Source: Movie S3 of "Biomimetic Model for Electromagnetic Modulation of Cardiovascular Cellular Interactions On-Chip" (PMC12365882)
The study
The authors build a PDMS organ-on-chip holding electrically conductive, magnetically responsive scaffolds, and test how electrical and magnetic stimulation affect human iPSC-derived cardiomyocytes, alone or with human umbilical vein endothelial cells (HUVECs).

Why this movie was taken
Cardiomyocytes were seeded on day 1 on a chip with PEDOT:PSS-coated coaxial fibres (PCL shell, gelatin core with iron oxide nanoparticles). HUVECs were added on day 3. Combined stimulation (0 to 10 V at 3 Hz, plus a magnet beneath) ran for 24 h from day 6. The living cells were filmed on day 7, before fixation. Single panel, transmitted light, no fluorescent marker, so the two cell types are not colour-coded. "Live" is printed in the frame. Scale bar 100 µm. No clock is printed and the frame interval is not stated; many frames are repeats. The exact position on the chip is not labelled in the frames.

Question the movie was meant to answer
Is there any contractile movement in the coculture, and if so, where, how often, and how is it coordinated across the field?

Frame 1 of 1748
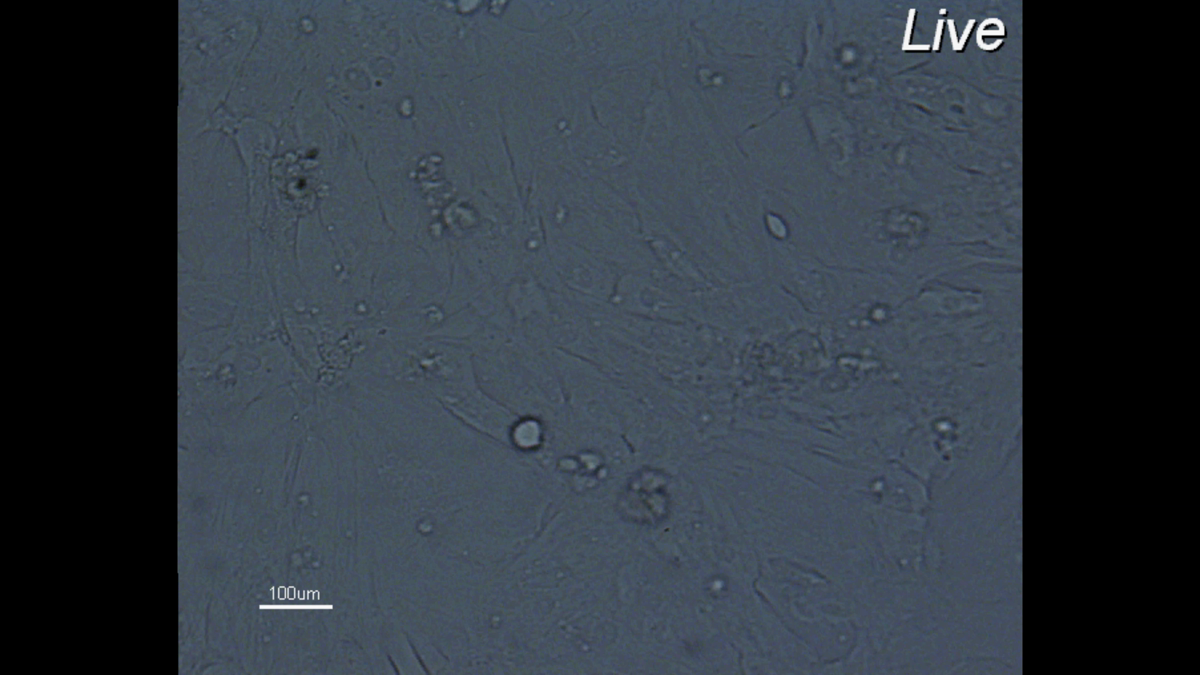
This living coculture pairs human iPSC-derived cardiomyocytes, which can beat on their own, with endothelial cells, which have no sarcomeres and do not twitch. In a cardiomyocote's normal cycle, membrane depolarisation opens L-type calcium channels, the entering calcium triggers more release from the sarcoplasmic reticulum, and calcium binding to troponin lets myosin shorten the sarcomeres. Gap junctions can pass the depolarisation to neighbouring cardiomyocytes, while adhesions also let a contracting cell drag passive neighbours. Endothelial cells, in other cocultures, influence cardiomyocytes mainly through secreted signals such as nitric oxide and neuregulin. The movie asks whether, after 24 h of electrical and magnetic stimulation, any cells beat, and whether they beat together.

The cells are attached and well spread, forming a thin, nearly continuous layer of flat and elongated cells; the fine streaks are probably cell edges and stress fibres, running in locally shared directions but with no single alignment across the field. Granular patches, including the one enlarged, may be thicker cardiomyocyte clusters or degenerating cells. Scattered round, refractile bodies are probably loosely attached or dying cells. Shape alone cannot separate the two cell types, no coated fibre is clearly identifiable, and one still frame cannot show beating.

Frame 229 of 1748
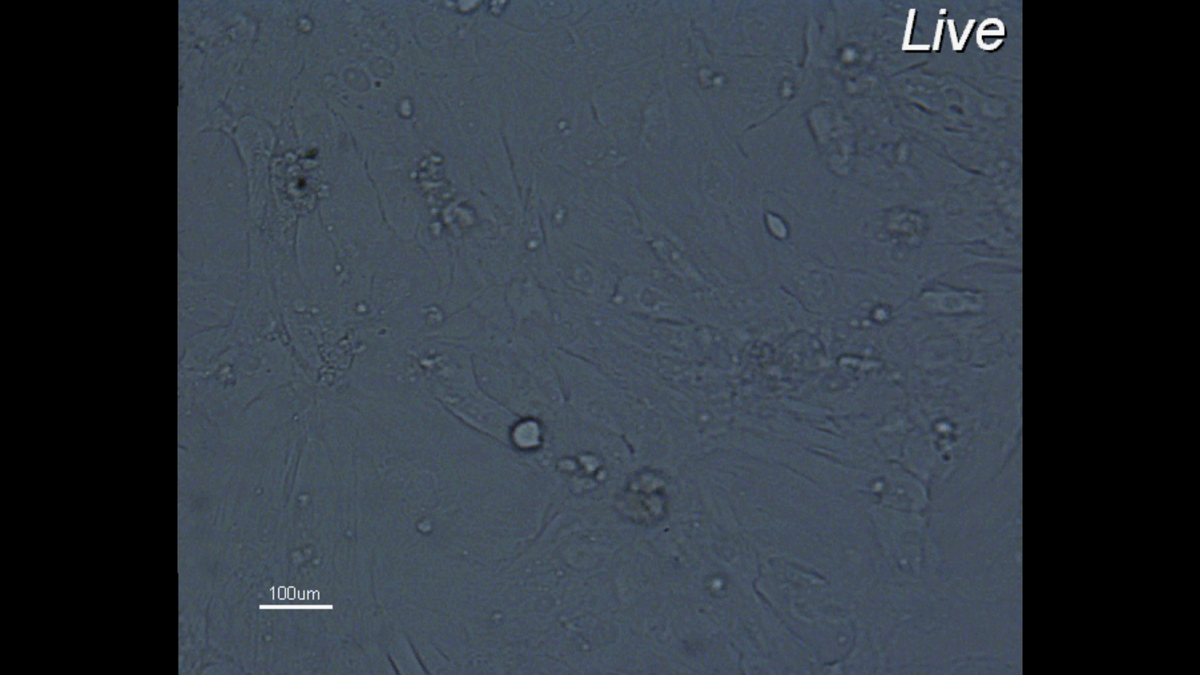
The coculture is beating: cardiomyocytes across the layer shorten and relax together, and this interval holds one complete contraction and most of a second. The cells are still slackening at frame 1, contract around frame 58, have half relaxed by about frame 124, and contract again around frames 172–190, still holding at the end. As calcium-activated sarcomeres shorten, the flat cell near the spindle-shaped body thickens and its border sharpens, moving 1–2 µm away from the middle of the layer. The small round body above the large granular patch is carried nearly 4 µm the same way.

Other groups are pulled toward their own centres at the same time: the two rounded clusters beside the bright round body move 3–4 µm toward the flat cells beyond them, and flat cells in the far corner of the opposite side shift by a similar amount. The spindle-shaped body and the bright round body stay within about half a micrometre, so neither a stage shift nor focus alone explains this. Which of the moving cells are cardiomyocytes and which are passively dragged is not marked.

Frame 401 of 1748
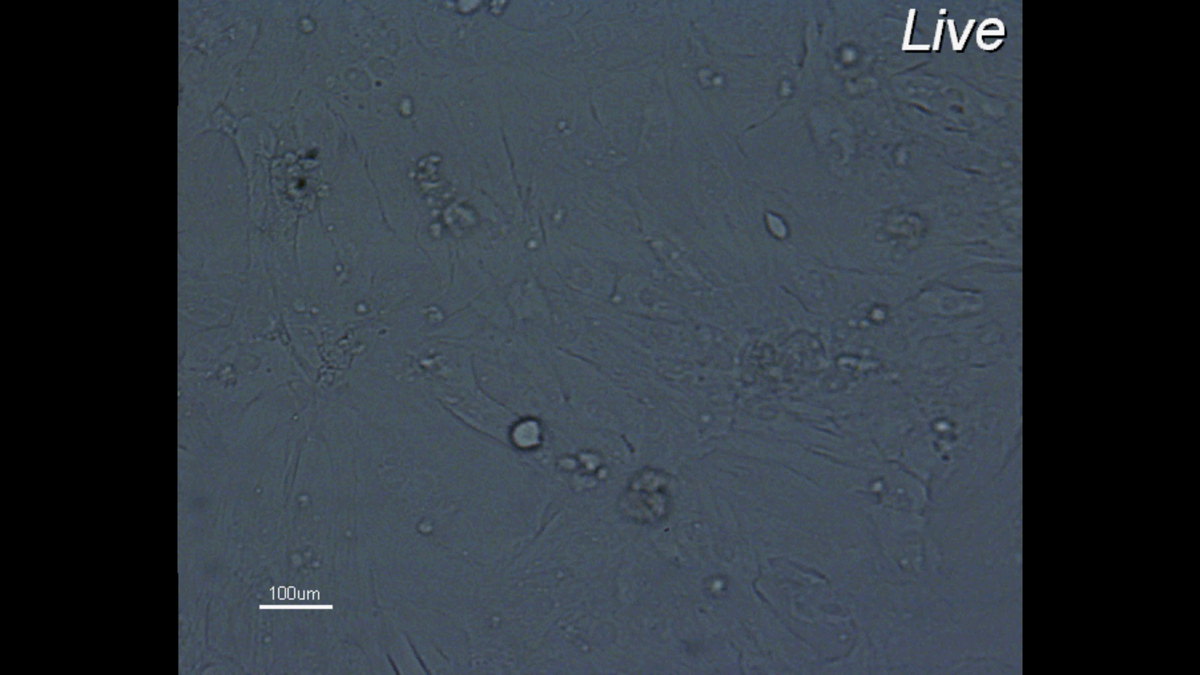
The coculture completes its next beat in this interval. The cells release the contraction they were holding by about frame 241, rest, contract again around frame 310, have half relaxed by about frame 373 and are at rest at the end. This is about 120–130 frames after the previous contraction, so the rhythm is regular so far. The flat cell near the spindle-shaped body stays well outlined while its sarcomeres are presumably short, then flattens and fades as calcium is cleared.

The pull is not confined to that cell. Cells left and right of the boundary between the middle of the layer and the large granular patch draw together by 2–4 µm, the rounded granular cluster is tugged 2–3 µm toward the flat cell, and the elongated cell farther along draws in its near end. All return. The centre of the large granular patch moves less than its margins because it lies beside the point the cells converge on. Endothelial cells between these groups, if that is what they are, can only be stretched and let go.

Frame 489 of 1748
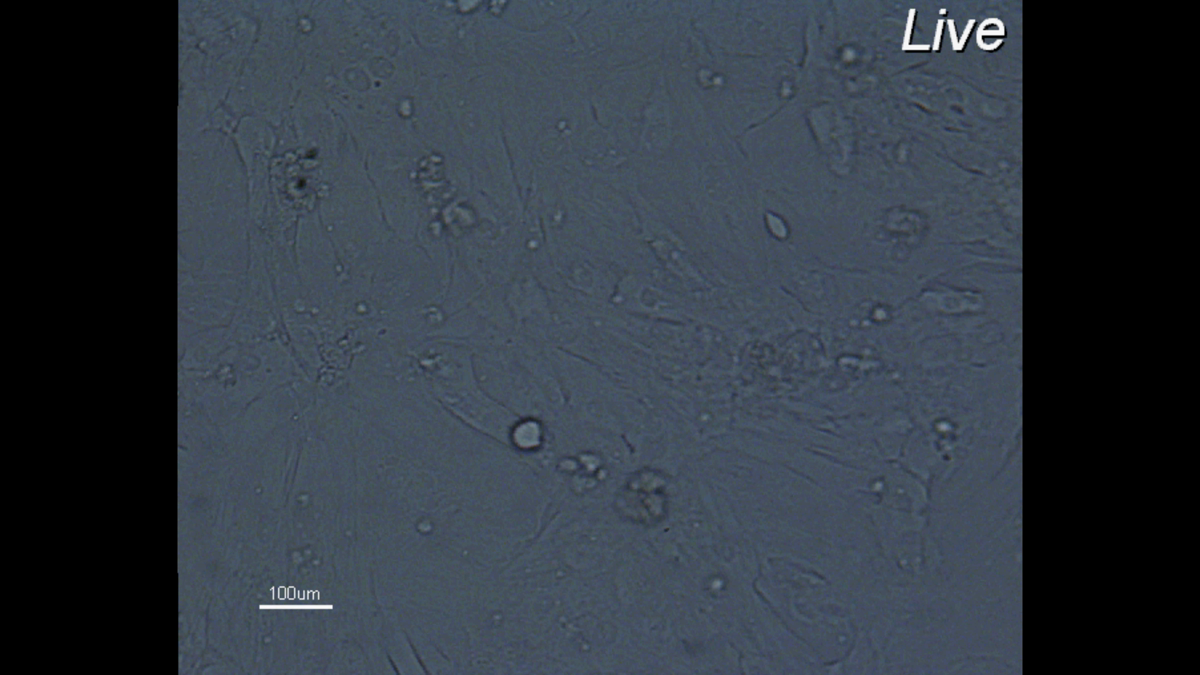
The layer rests briefly, then contracts again around frame 430 and is only beginning to let go by the end. The flat cell near the spindle-shaped body turns from faint to clearly outlined, as expected when shortening sarcomeres thicken it. The elongated cell farther along the same side sharpens with it, and its near end is drawn in. The small round body above the large granular patch moves about 3 µm away from the middle of the layer and the rounded granular cluster moves about 3 µm toward the flat cell, so these changes are displacement as well as contrast.

The same contraction appears in the middle of the layer, around the rounded clusters and on the opposite side, starting within about one camera update everywhere. Near-simultaneous onset over more than a millimetre fits electrically coupled cardiomyocytes better than one cell dragging its neighbours, since stretched, almost still regions separate the contracting groups. This contraction again follows the last by about 120 frames.

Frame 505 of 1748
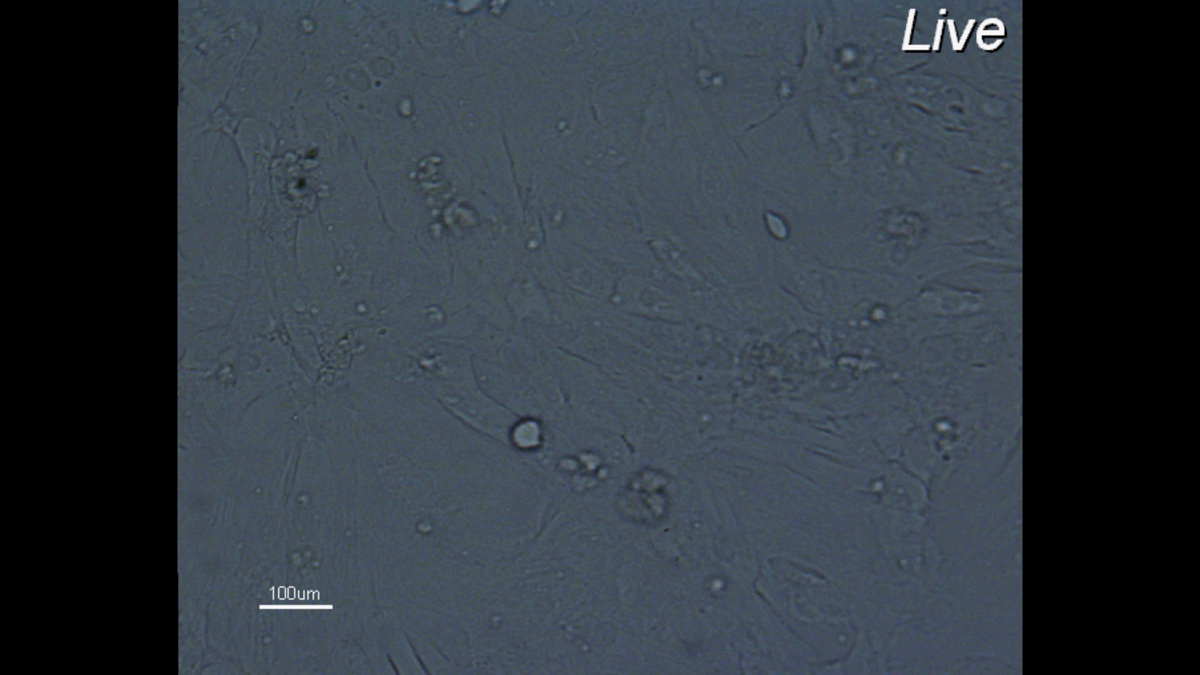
The coculture relaxes. Within these few frames most of the contraction is released, and the flat cell near the spindle-shaped body loses its outline as it spreads flat again. Displaced neighbours spring back together: the small round body above the large granular patch returns about 2 µm toward the middle of the layer, the rounded granular cluster moves nearly 3 µm back from the flat cell, and the rounded cluster beside the bright round body also recoils about 2 µm. Calcium being pumped back into the sarcoplasmic reticulum would let the sarcomeres lengthen, and the stretched layer then pulls the cells back to their resting positions.

The thin streaks in the middle of the layer become clearer at the same time, as the cells carrying them flatten toward the focal plane; a cell that fades and a streak that sharpens can therefore belong to one relaxation. The spindle-shaped body moves by only about 0.1 µm, so this is not a sideways shift. Relaxation is slower than the onset of contraction, as in normal heart muscle.

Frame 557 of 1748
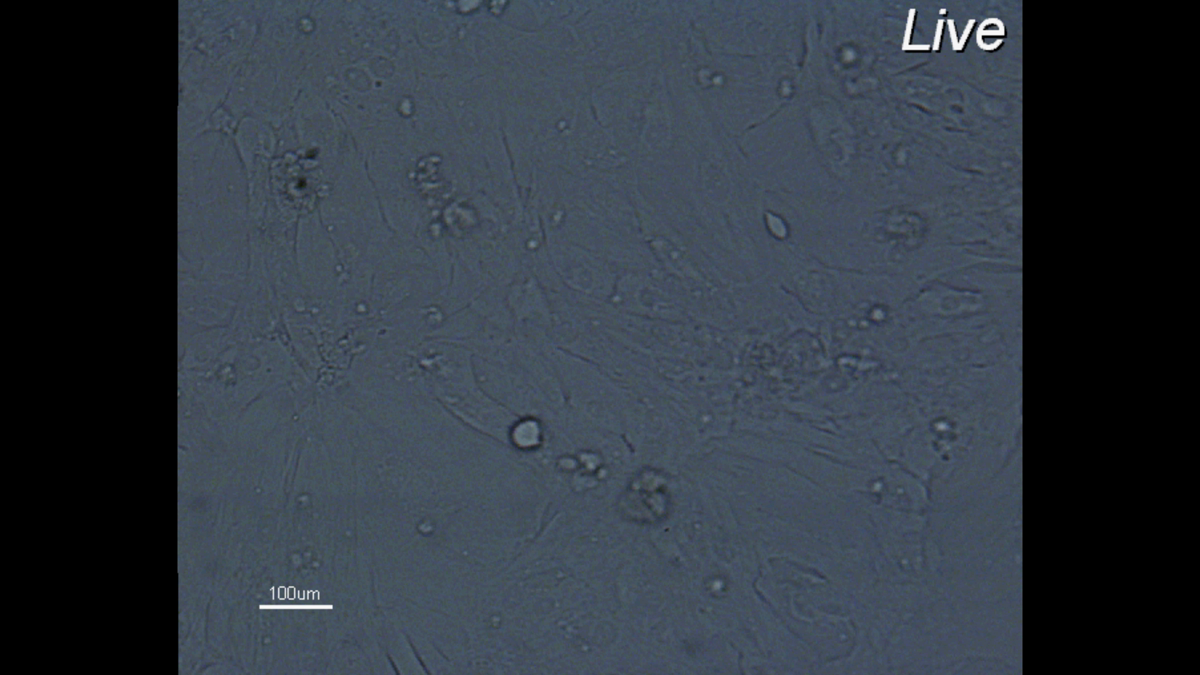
The coculture is in the resting phase between two beats. The last of the relaxation runs out early: the small round body above the large granular patch settles by about another micrometre, and the one above the flat cell recovers from a slight recoil past its resting place. Cell ends, junctions and clusters then hold still. The flat cell near the spindle-shaped body stays faint, the state it takes whenever its neighbours are slack.

This pause is expected of cells that beat spontaneously: calcium has been cleared, the sarcomeres are long, and the membrane is between depolarisations. The stillness is shared by all groups that moved in the earlier contractions, on both sides of the layer, so the whole network rests together rather than one patch falling silent. It does not mean that the layer is made of non-beating cells. The small contrast changes in scattered flat cells here are within what slow settling and focus can give.

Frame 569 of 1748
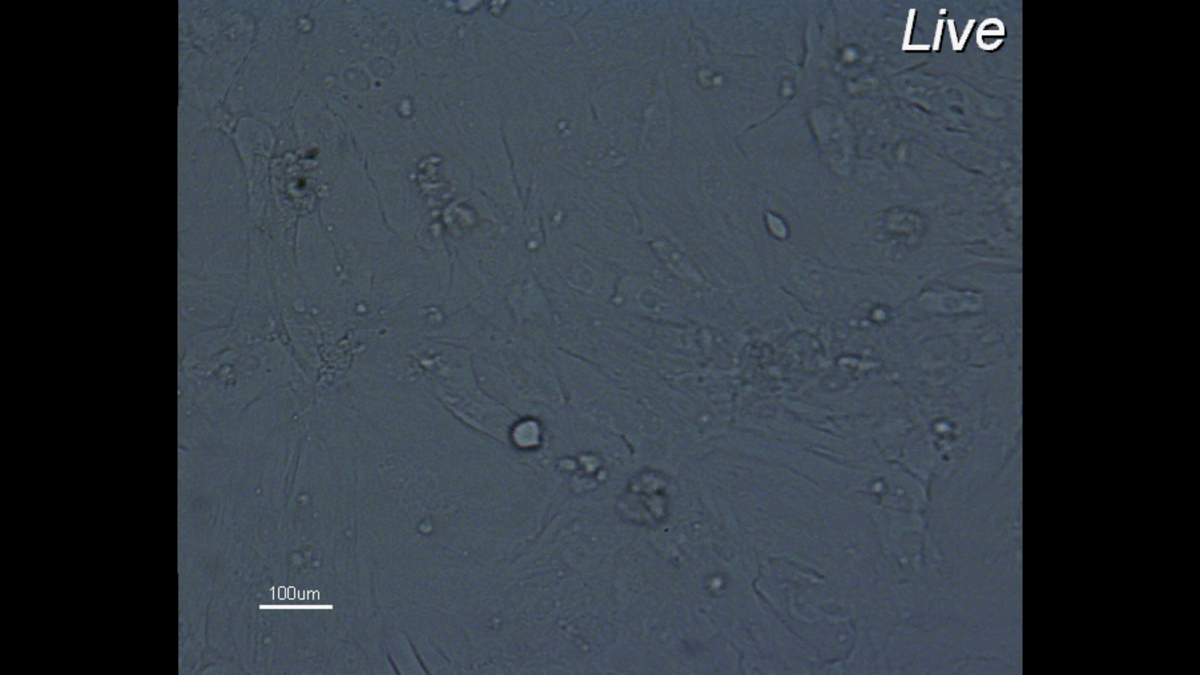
The next contraction starts. After a still beginning, the whole coculture jumps to about two thirds of full contraction in one camera update near frame 568 and stays there to the end. The small round body above the large granular patch moves nearly 2 µm away from the middle of the layer, the rounded granular cluster moves about 2 µm toward the flat cell, and the rounded cluster beside the bright round body moves about 3 µm. The flat cell beyond the spindle-shaped body sharpens at the same step. Thin cells along the margin of the large granular patch wrinkle into clearer ridges as they are drawn toward the middle of the layer.

Depolarisation probably spread through the coupled cardiomyocytes faster than the camera updates, since both sides of the field respond together. The spindle-shaped body does not follow. No release is seen because the interval ends during the contraction.

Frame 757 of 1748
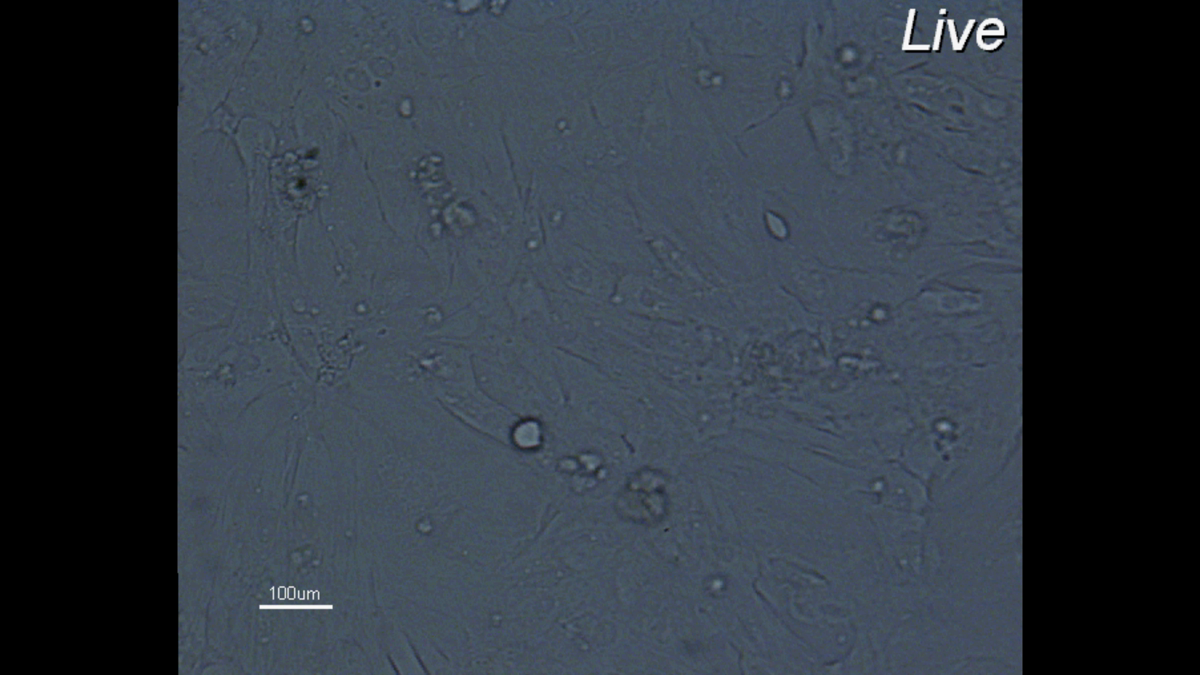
The coculture releases its contraction around frame 631, rests, contracts again around frames 688–700 and is more than half relaxed at the end. The flat cell beyond the spindle-shaped body shows each phase: sharp while the layer is contracted, faint at rest, sharp again, then fading. The elongated cell on the same side follows the same cycle.

The small rounded bodies above the flat cell end about 3 µm nearer the middle of the layer. This is the release, not the pull: during contraction they are carried away from the middle, and as the sarcomeres lengthen they spring back slightly past their resting place, probably because some neighbours are still contracting. The small round body above the large granular patch has also come halfway back. The rounded clusters beside the bright round body and cells on the opposite side go through the same beat, so the movement is shared across the field although each group pulls toward its own centre. The interval between these two contractions is again about 130 frames.

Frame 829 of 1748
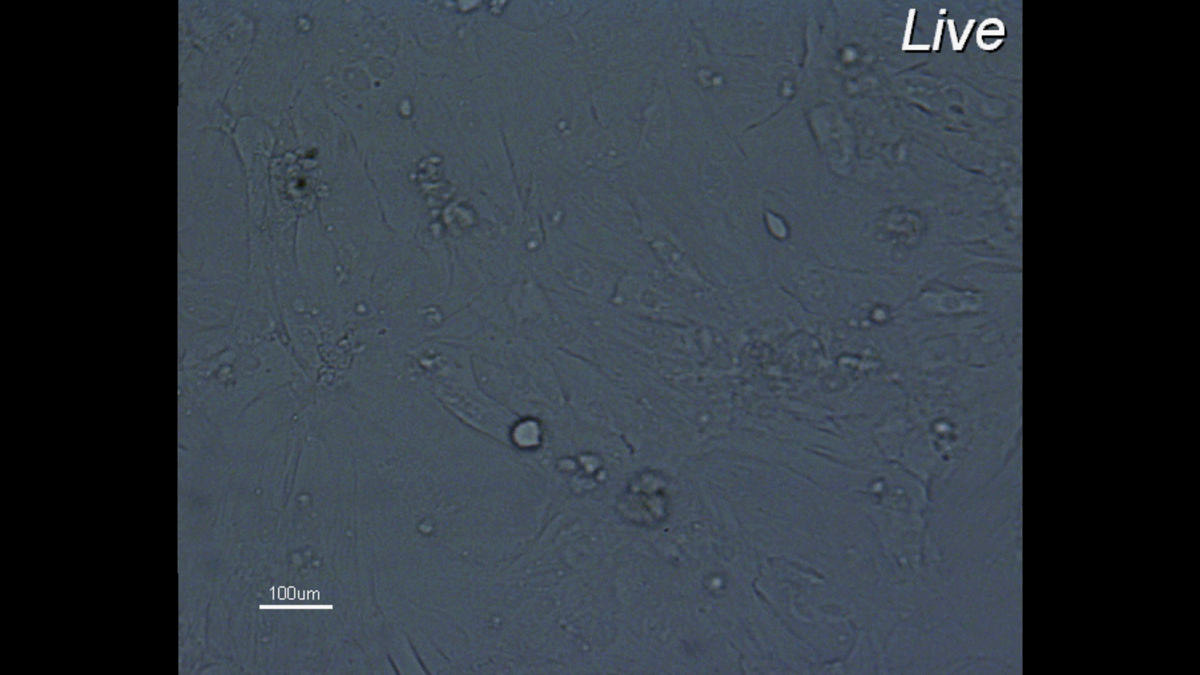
The layer finishes relaxing, rests, and contracts again around frame 826. The flat cell beyond the spindle-shaped body is faint through the rest and sharpens late, at the moment the small rounded bodies above it move about 3 µm away from the middle of the layer. Sharp border and outward position therefore belong together: both are the contracted state, produced as shortening cells in that group pull their surroundings toward themselves and away from the middle.

Streaks in the middle of the layer and cell edges on the opposite side change at the same step because cells there contract too. The rounded cluster beside the bright round body moves more than 3 µm toward the flat cells beyond it, while the spindle-shaped body, lying in a quiet region between groups, stays put. The onset comes about 125 frames after the previous one. One shared, fast onset in groups that pull in different directions points to a common electrical trigger, probably passed through gap junctions, rather than to a shift of the dish or focal plane.

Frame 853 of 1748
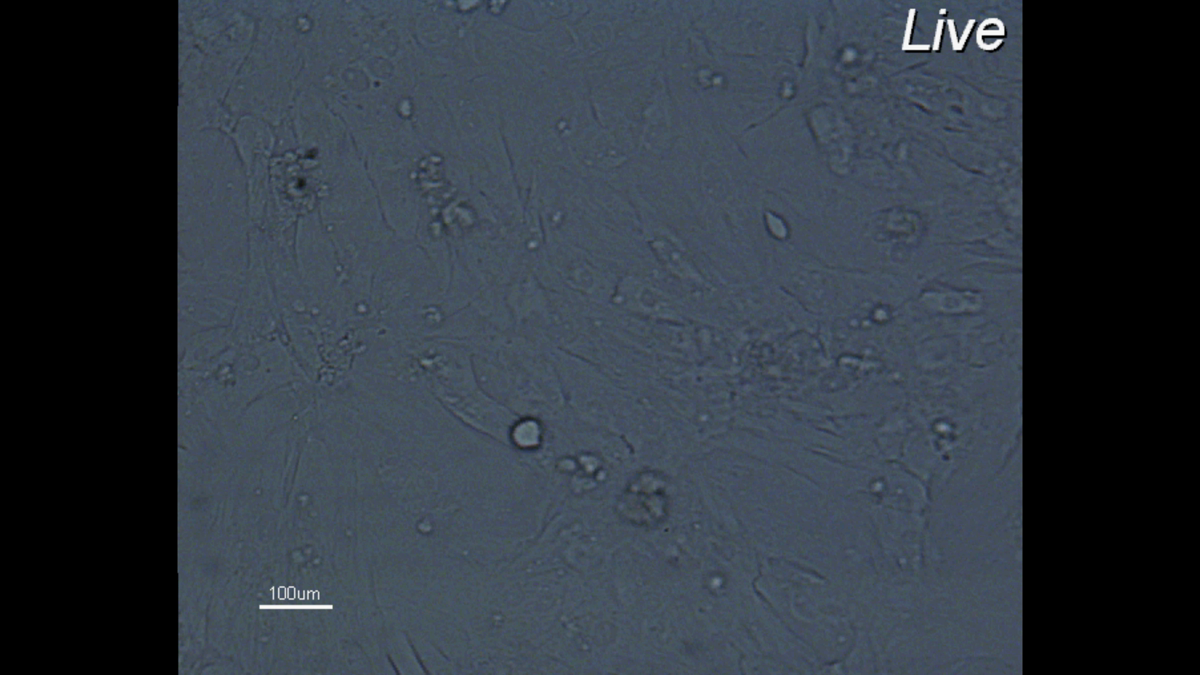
The coculture stays contracted and tightens to its peak. The cells add the last part of their shortening: the small round body above the large granular patch moves a further 1.5 µm away from the middle of the layer, the one above the flat cell a little less than a micrometre, and the others settle at their most displaced positions. The flat cell beyond the spindle-shaped body remains well outlined, and its lower lobe becomes clearer.

The movement is slow because the fast onset has already passed. Activated sarcomeres are now shortening against the stretched cells between the contracting groups, which take up the pull; the thin cell edge emerging beneath the spindle-shaped body is probably one of these margins being drawn taut. A still layer with sharp flat cells is therefore a held contraction, not a pause. At peak, roughly two fifths of the field is displaced by more than a micrometre.

